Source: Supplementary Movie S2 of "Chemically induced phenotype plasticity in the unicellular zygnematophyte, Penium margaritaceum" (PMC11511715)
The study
The authors treat this zygnematophyte (a group of algae sister to land plants) with drugs, including the actin-disrupting agent cytochalasin E, and examine cell shape, expansion, division and the cell wall. An untreated cell is an elongated cylinder of two equal semi-cells joined at a central isthmus.

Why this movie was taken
It follows cells after the drug is removed. Cells were treated with 8 µg/mL cytochalasin E for 3 days, labelled live with the antibody JIM5, washed, and filmed in fresh medium, embedded in 4% agarose under continuous transmitted light. Left panel: brightfield. Right panel: the same field in TRITC fluorescence (orange), showing JIM5 bound to homogalacturonan, a pectin of the outer cell wall. The label was applied once, before filming, so it marks wall already present then; wall made later is unlabelled. Images were taken every 30 min with a 10x objective; the printed clock (h:min:s) runs from 00:00:00 to 68:30:00. Scale bars 100 µm.

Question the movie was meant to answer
After cytochalasin E is washed out, do the cells grow or divide, and if so where along their length, when, and with what resulting shapes?

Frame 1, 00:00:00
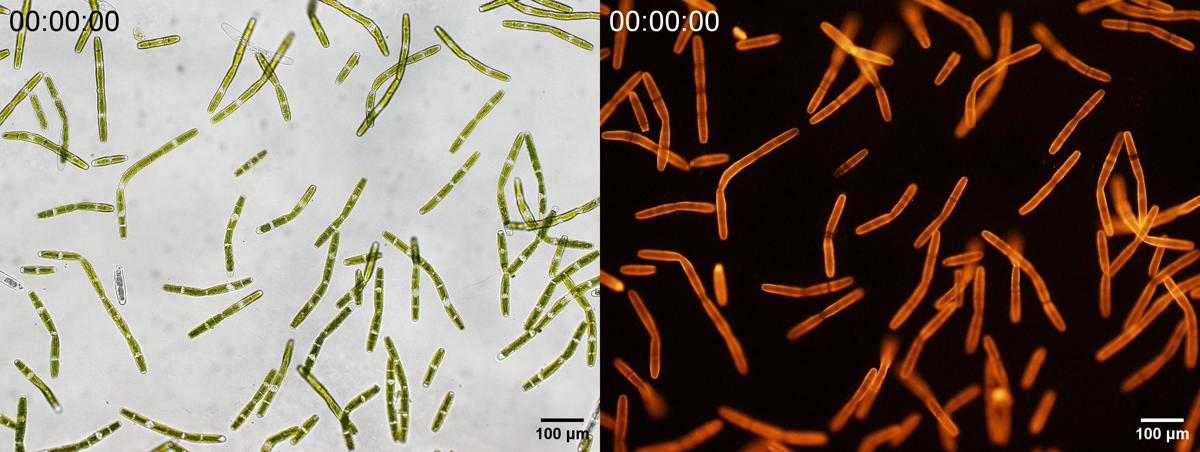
Each *Penium* cell is a single cylinder whose two semi-cells meet at the isthmus, and its wall largely determines its shape. In untreated cells, other work shows that Golgi-derived vesicles deliver highly esterified homogalacturonan to a narrow isthmus zone. There it is de-esterified and cross-linked by calcium into the stiff outer lattice that JIM5 recognizes, while older wall is displaced toward the poles [PMC4844280]. Actin cables carry the cytoplasmic streaming that moves these vesicles, and cytochalasin E disrupts the filaments. The washout asks whether growth and division resume, and whether they return to the isthmus. Because JIM5 was applied once, wall added later should appear as an unlabelled gap between labelled pieces.

At time zero most cells look alive, with green chloroplasts interrupted by clear gaps, some cells having several; a few are pale, probably dead, shells. JIM5 outlines nearly the whole surface out to the rounded poles, so most of the existing wall carries the mark. Many cells are long, bent or narrowed near the middle. In the paper's companion movie, cells kept in the drug reach this shape by elongating without separating: the old isthmus narrows and bends while clear gaps appear in each half. These long cells are therefore probably quasi-filaments, two or more units joined where cytokinesis failed. A few narrow dark bands already cross the label, some of them one per half, perhaps wall added since labelling or isthmus bands that bind the antibody poorly. One frame cannot show growth, so these bands are the baseline.

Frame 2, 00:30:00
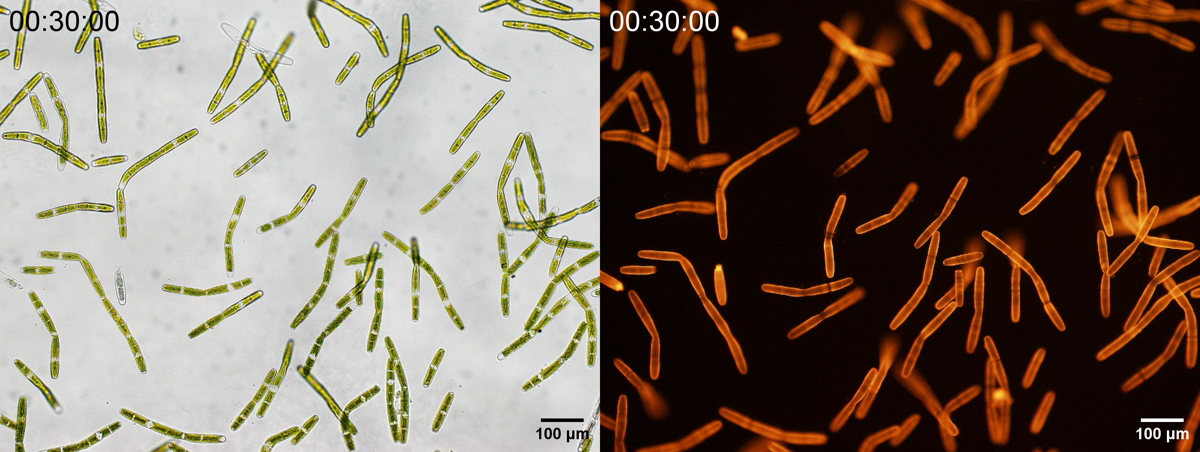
The cells show no resolvable growth or division in the first half hour after washout. Cell lengths, bends and constrictions are unchanged, and no labelled wall has separated into pieces. Narrow JIM5-poor bands look crisper in several cells, but a small focus shift as the cells settle in the agarose explains this better than new wall. They have not clearly widened, and the outlines of whole cells have sharpened along with them.

The persistence of the clearest bands at the same sites makes them credible features of the wall, and some cells carry one well away from mid-length. Those off-centre bands could be places where expansion or division was set up during treatment, but only later widening would show that they are active.

Actin filaments often re-form within minutes to hours of cytochalasin removal in other cells. Here, secretion may already be recovering unseen, since a micrometre or two of added wall would be hard to detect at this magnification.

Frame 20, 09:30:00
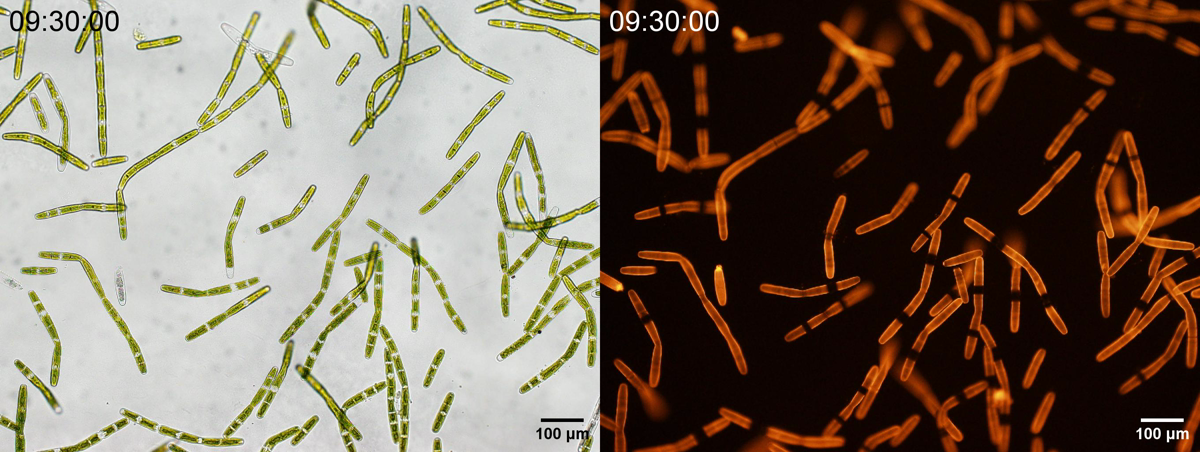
Many *Penium* cells have resumed expansion, inserting new wall in discrete rings, and the earliest of them are already dividing there. From about 03:30, narrow JIM5-poor sites widen into sharp gaps, staggered between cells and reaching roughly 25-35 µm by 09:30 in the faster ones, at about 3-5 µm per hour. The cells lengthen as labelled segments move apart, so this is growth rather than label loss. The poles stay labelled, with no sign of tip growth. Some faint bands noted earlier were therefore active or poised growth zones, and the first hours concealed a lag.

Several long cells grow at two sites, one on each side of a central bend or constriction that does not itself open. Each half thus behaves like a cell with its own isthmus. Probably these are the products of a division that failed under the drug, as in the companion movie of cells kept in it. Focused pectin secretion has presumably recovered along with actin, which is not seen here.

One long bent cell stops widening both rings at about 08:00. In brightfield, the clear gap inside one of its rings turns into a notch by about 08:30 and into two facing rounded ends by 09:30. Cytokinesis has therefore resumed within hours of washout, in the middle of wall made since then. Other cells, including some short or bent ones, barely change.

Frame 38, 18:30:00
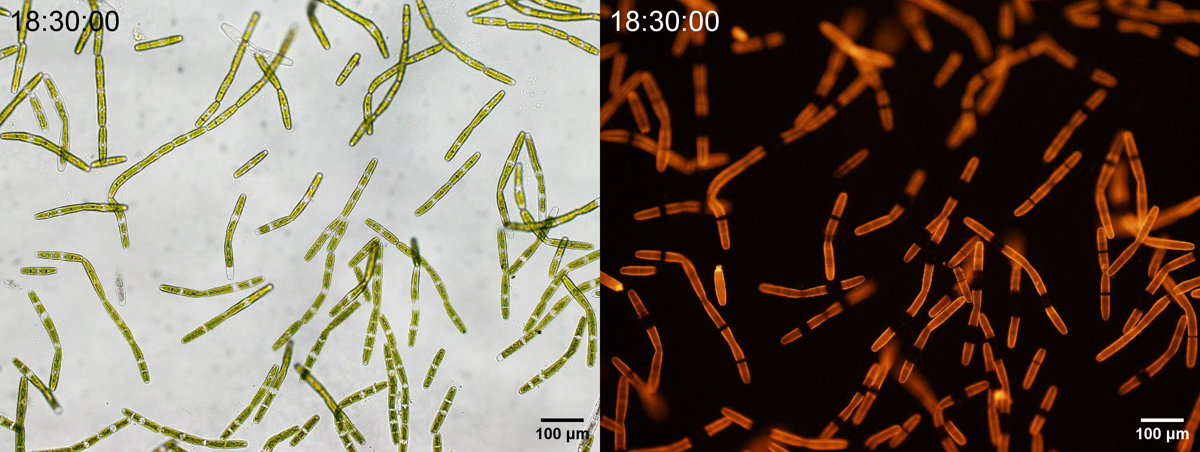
The early starters divide, each at the centre of its new wall, while a second group begins localized expansion. In at least three long cells with two rings each, widening ends between about 11:00 and 12:30, at roughly 50-58 µm. Brightfield shows the sequence: a broad clear gap forms inside the unlabelled ring, the outline pinches inward there around 11:00-11:30, and by 12:00-12:30 two rounded poles face each other. The rings gain about 8-14 µm in the final hour, against 4-6 µm per hour before, then stop. Probably turgor rounds out the freshly made end walls once the daughters part; in untreated cells, too, new poles are reported to expand briefly after cytokinesis [PMC4844280]. Both rings of a cell divide within about an hour of each other, so the two halves share their timing. The old central bend or constriction stays closed, and sisters remain end to end, probably held by agarose or outer wall.

The bent two-zone cell that stopped at 08:00 does not lengthen further, and its second ring is now also pinched. Its pause, and that of the other early starters, thus follows division.

Recovery is asynchronous. Cells that carried nearly continuous JIM5 label at 09:30 open narrow gaps, most clearly between 17:00 and 18:30, and a centrally constricted cell opens one on each side of its constriction. Gaps remain sharp-edged, so old wall is displaced as cylinders rather than stretched. The late starters suggest that lack of growth at 09:30 often meant delay, not permanent damage.

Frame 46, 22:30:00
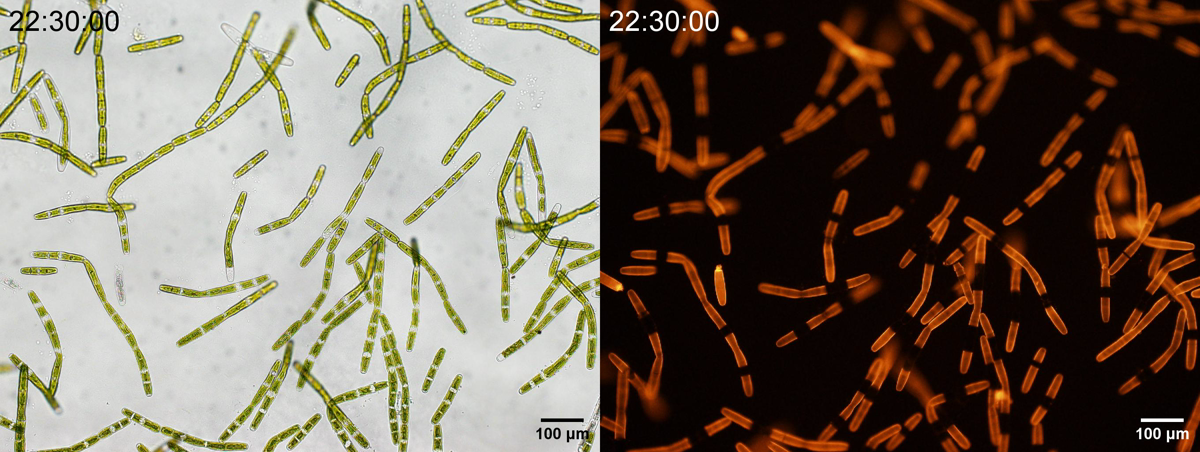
The late starters are now in steady elongation, while the early starters that have divided rest. The centrally constricted cell shows it best: its two narrow JIM5-free rings widen together through the interval, each adding roughly 15-18 µm (about 4 µm per hour), and the cell pushes outward at both ends. Its constriction stays labelled and closed. Another cell to its side also widens two zones at similar rates. Such pacing suggests shared control, perhaps through cell-cycle state, turgor or wall-precursor supply, with secretion focused at two sites.

In brightfield the new segments have about the same width as the old wall and do not visibly bulge. The recovered cells can therefore build near-normal cylinders, while old bends and constrictions persist, probably because that wall is already cross-linked.

Division continues cell by cell. One early starter with an already wide gap adds a last 10 µm by about 19:30, stops at some 75 µm, and then shows a notch in its unlabelled wall. A slower neighbour widens one ring at about 6 µm per hour until about 22:30, when brightfield shows a narrow waist inside its new wall. The long bent two-zone cell stays unchanged as daughters lying end to end. Expansion of a ring thus generally ends in cytokinesis there.

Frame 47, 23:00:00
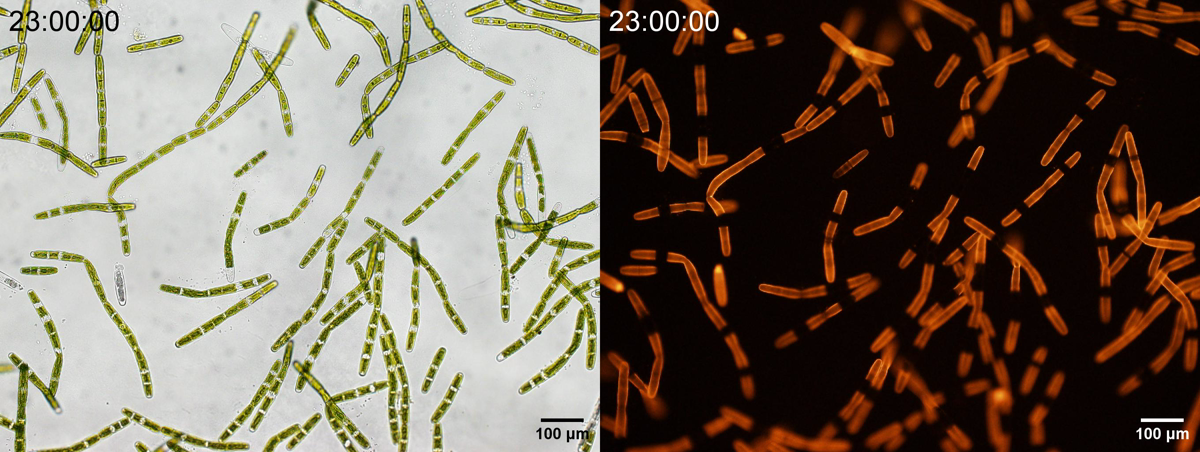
The cells add no wall that can be resolved in this half hour. The JIM5-free rings of the centrally constricted cell gain at most about 2 µm each, which is close to the resolution limit here and what their earlier rate of about 4 µm per hour predicts. Secretion at the late starters' growth zones is therefore probably continuing. The bent two-zone cell and the neighbour with a very wide gap keep exactly the same width, as expected of cells that have already divided and are resting.

The apparent changes come mainly from a new focal plane, which blurs some cells and brings others at different depths into view. Newly visible labelled pieces and brighter clear gaps between chloroplast lobes are thus not new divisions or chloroplast splitting. The same refocus makes the paired rounded ends inside several unlabelled rings easier to see. Labelled segments still stay aligned across these rings because sisters remain end to end. Old bends and constrictions remain unchanged.

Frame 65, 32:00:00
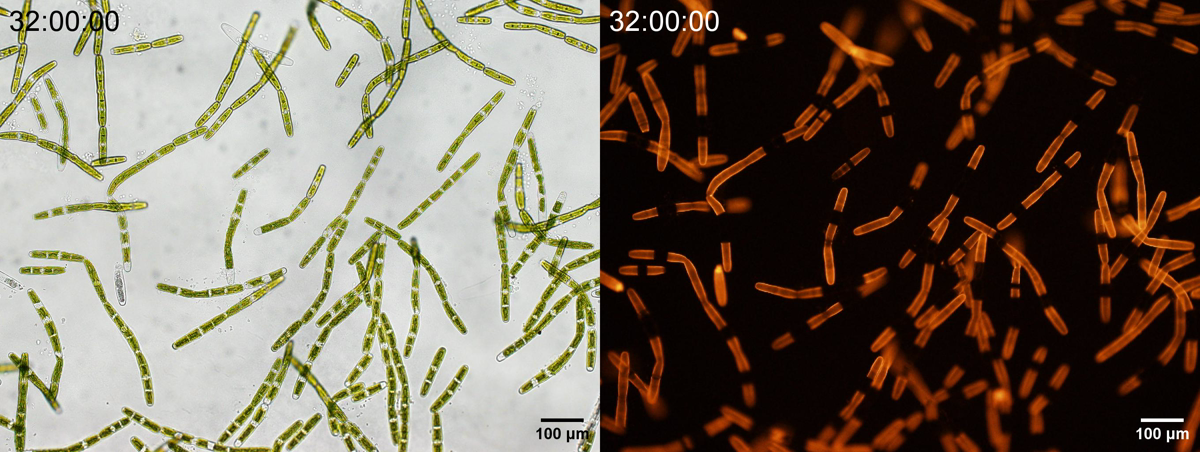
Expansion and division continue cell by cell, and growth zones are still being activated almost 30 hours after washout. A labelled stretch that was continuous at 23:00 gains a hairline JIM5-free band by about 27:30, which is a clear ring by 29:00 and widens by 32:00. It belongs to a daughter of the wide-gap cell, which divided earlier, and lies within old wall just behind the border with the new wall. A cell made of one old and one new half has therefore started its next isthmus near their junction, as reported for daughter cells.

Elsewhere, a bent filament pushes one labelled end outward by roughly 30-40 µm through an off-centre ring, about 4 µm per hour. By 32:00 brightfield shows two rounded ends in the middle of that ring, so this growth too ends in division. Several neighbours lengthen similarly, while their old bends persist.

The centrally constricted cell behaves differently: both rings stop within an hour or so of each other, at about 24:00-25:00 and about 30-35 µm, and no pinch forms in its lower ring by 32:00. This pause comes before division, so a growth round can halt part-way, perhaps through the cell cycle or precursor supply.

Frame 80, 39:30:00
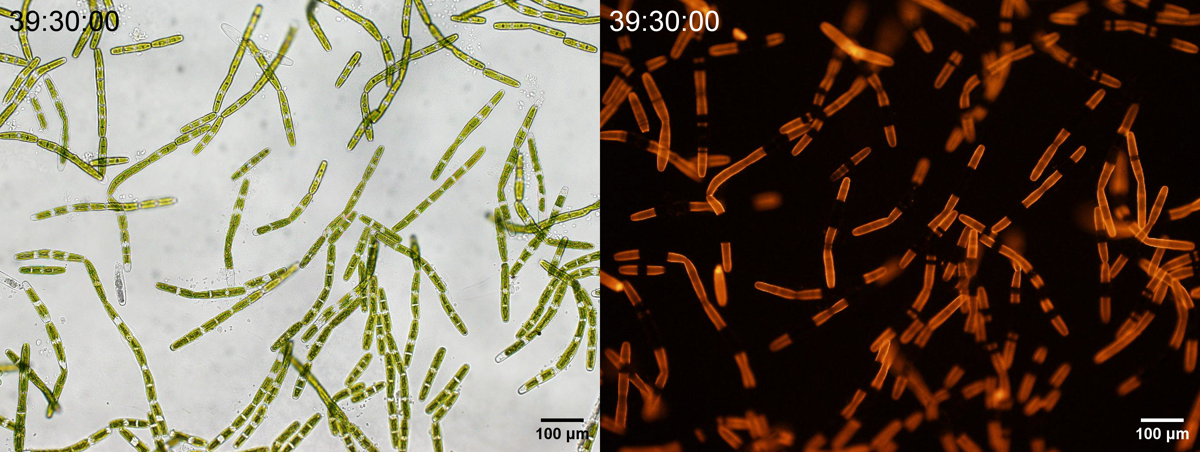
Several *Penium* cells that divided in the first round now start a further round of localized expansion, placed at the edge of wall made in the previous round. In one bent cell, the JIM5-labelled middle segment opens a narrow ring near each end between about 34:30 and 37:00, and both have widened by 39:30. Each ring cuts into old wall and leaves a thin labelled collar beside the earlier gap, so the new zone lies just inside the old-new border. Other filaments gain similar collars from about 33:30-36:00, some 22-25 hours after they last stopped growing. Since division fell in the middle of the earlier gap, each new ring sits well inside a daughter, near the junction of its old and new halves. This matches the position of daughter isthmuses in untreated cells, so site selection is probably recovering. Near-simultaneous opening at the two ends suggests shared cell-cycle control.

Another cell pushes a labelled pole outward by roughly 60 µm (7-8 µm per hour), perhaps by adding output from two zones. The centrally constricted cell stays paused until about 39:00, and old bends persist.

Renewed growth pushes sisters out of line. At one division site of the long two-zone cell, brightfield shows the two rounded ends overlapping side by side by 39:30, and at its other site they are slightly offset, so these are separate cells.

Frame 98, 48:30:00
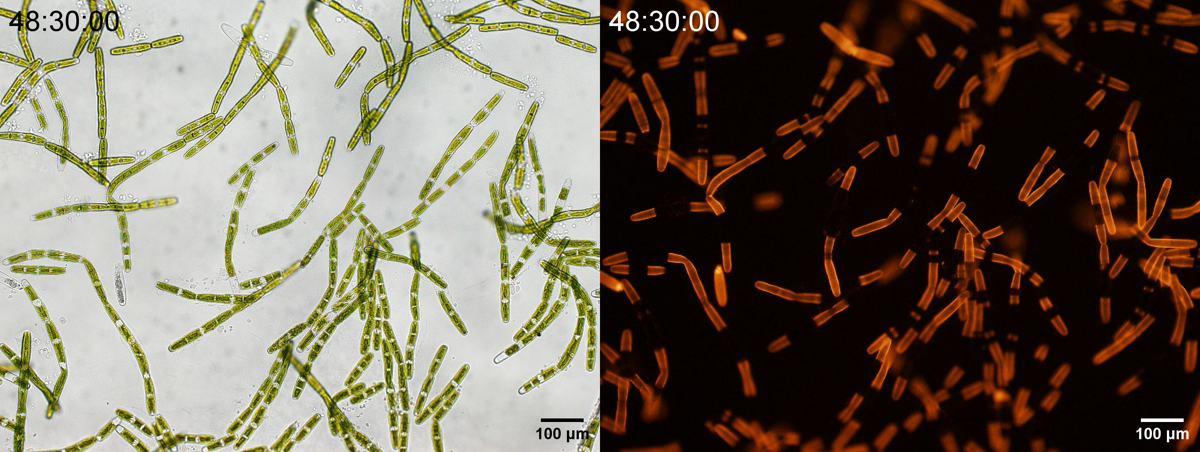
The cells of the second round keep elongating, and sisters from the first divisions part further. The many-segmented bent cell gives the best evidence: at one of its division sites the middle daughter pushes its rounded new pole alongside its sister, and brightfield shows two overlapping cells instead of one continuous cylinder. At its other site, two rounded ends face each other with a small offset and hold position to within a few micrometres. Both breaks fall in JIM5-free wall, so the new poles were built within material added after washout.

The centrally constricted cell resumes after some 14 hours of rest. From about 39:00 its lower ring widens again, from roughly 35 to 80 µm by 48:30 (about 5 µm per hour), and a first hint of a notch appears in the new wall. The earlier pause was therefore reversible, and one ring can be built in two bouts.

Two neighbouring, roughly parallel filaments keep elongating. One pushes a labelled, rounded pole along its neighbour by 40-50 µm (about 5 µm per hour). The other widens the unlabelled gaps on both sides of an old labelled piece, by roughly 25-50 µm. Old constrictions persist in labelled wall while new segments are near-normal cylinders, so growth appears to dilute inherited defects without repairing them.

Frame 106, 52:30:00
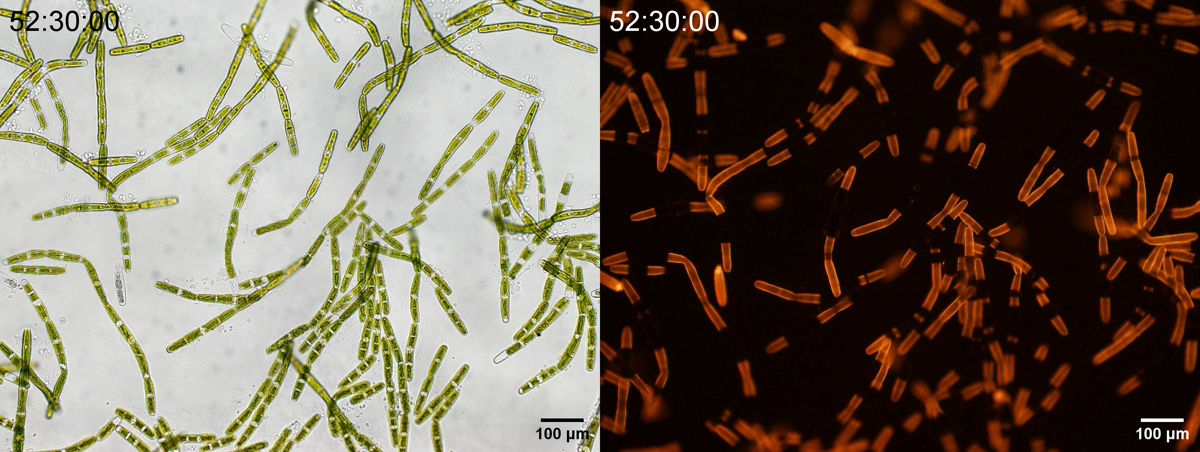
Cells that had been resting are opening new growth zones while others keep elongating, so cycles of wall insertion continue two days after washout. In at least two separate cells, a labelled, pole-bearing piece gains a narrow JIM5-free ring just inside its inner edge by 52:30, leaving a thin labelled collar. The same position recurs in unrelated cells, which strengthens the case that cells place the next zone beside the old-new border. That fits daughters made of one old and one new half, each with its isthmus near their junction.

Division also goes on. The centrally constricted cell brings its lower gap to about 100 µm, and brightfield now shows two rounded ends within that unlabelled wall. In the bent two-zone cell, two sisters that had faced each other start sliding past one another: their labelled collars come about 25 µm closer in four hours while the outer labelled pole stays put, and their rounded ends overlap in brightfield. Only separate cells could do this.

One filament drives its labelled pole outward by about 30 µm (7-8 µm per hour), its earlier collars remaining as thin bands. In a crowded group, elongating cells increasingly lie side by side, their labelled ends advancing roughly 15 µm. Several bent cells barely change, and their old bends persist.

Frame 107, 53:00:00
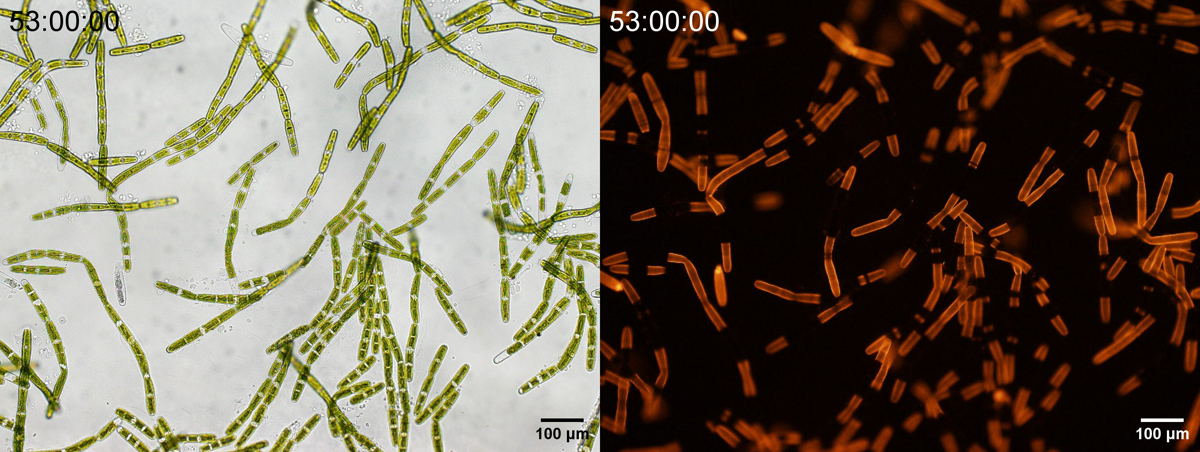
The cells make no resolvable change in this half hour. Labelled poles, middle pieces and thin collars keep their places to within about 2-3 µm, with no new JIM5-free ring, no sideways slip between neighbouring pieces and no daughter separation. This does not show that expansion stopped: a typical zone at 3-5 µm per hour would add only about 2 µm. Even the fastest filament, at 7-8 µm per hour, would gain about 4 µm, only slightly above what can be measured here. Slow secretion at the open zones is probably continuing.

The narrow collars keep their width and sharp borders, as expected if that older wall is cross-linked and carried along passively. The rings that opened by 52:30 are still present, so they are real growth zones and not focus flicker, though their widening is too small to measure yet. Old constrictions and bends also persist.

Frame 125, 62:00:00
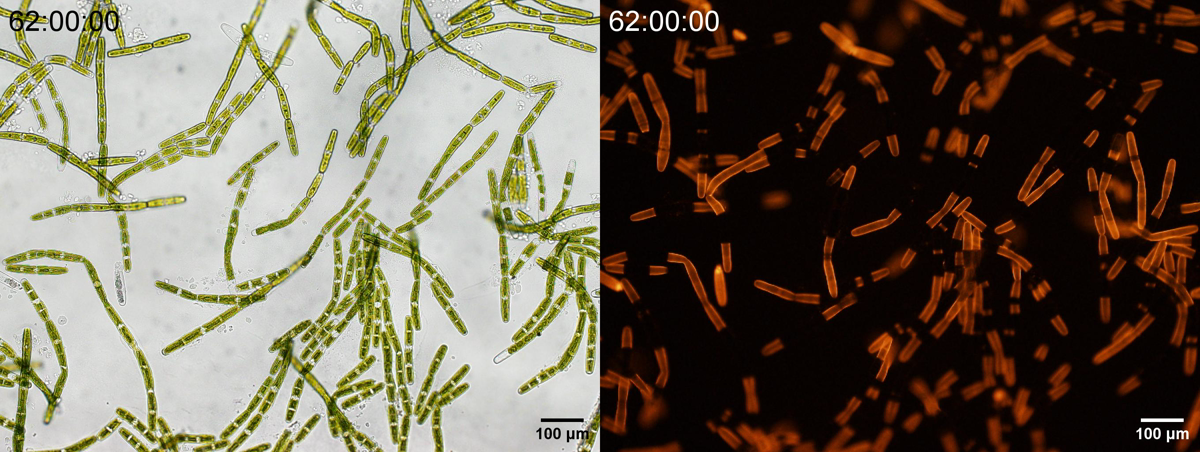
The *Penium* cells open further growth zones and divide again, and elongation now pushes the crowded filaments against each other. In two neighbouring filaments, a JIM5-labelled piece develops a narrow ring at about 53:00-54:30, cutting off a short collar. Both rings keep widening, to roughly 20-35 µm by 62:00, or about 3-4 µm per hour. A ring already open just inside a labelled pole in another cell also widens, confirming it as an active site. Each collar keeps its own length, so new wall is inserted at one edge and the old lattice is not stretched.

One labelled pole swings through some 30-40° or more as a neighbouring filament elongates against its tip. The cell behind it was straight at 55:30; by 62:00 brightfield shows a sharp hinge between two rounded ends inside its second-round gap, with the labelled collar on one side and the labelled pole on the other. A daughter has therefore probably been cut off there, a second division in a filament that had already divided near 12:00, and growth thrust turns it at the new joint.

A long, almost continuously labelled cell nearby opens no clear ring even now, so recovery remains incomplete and asynchronous.

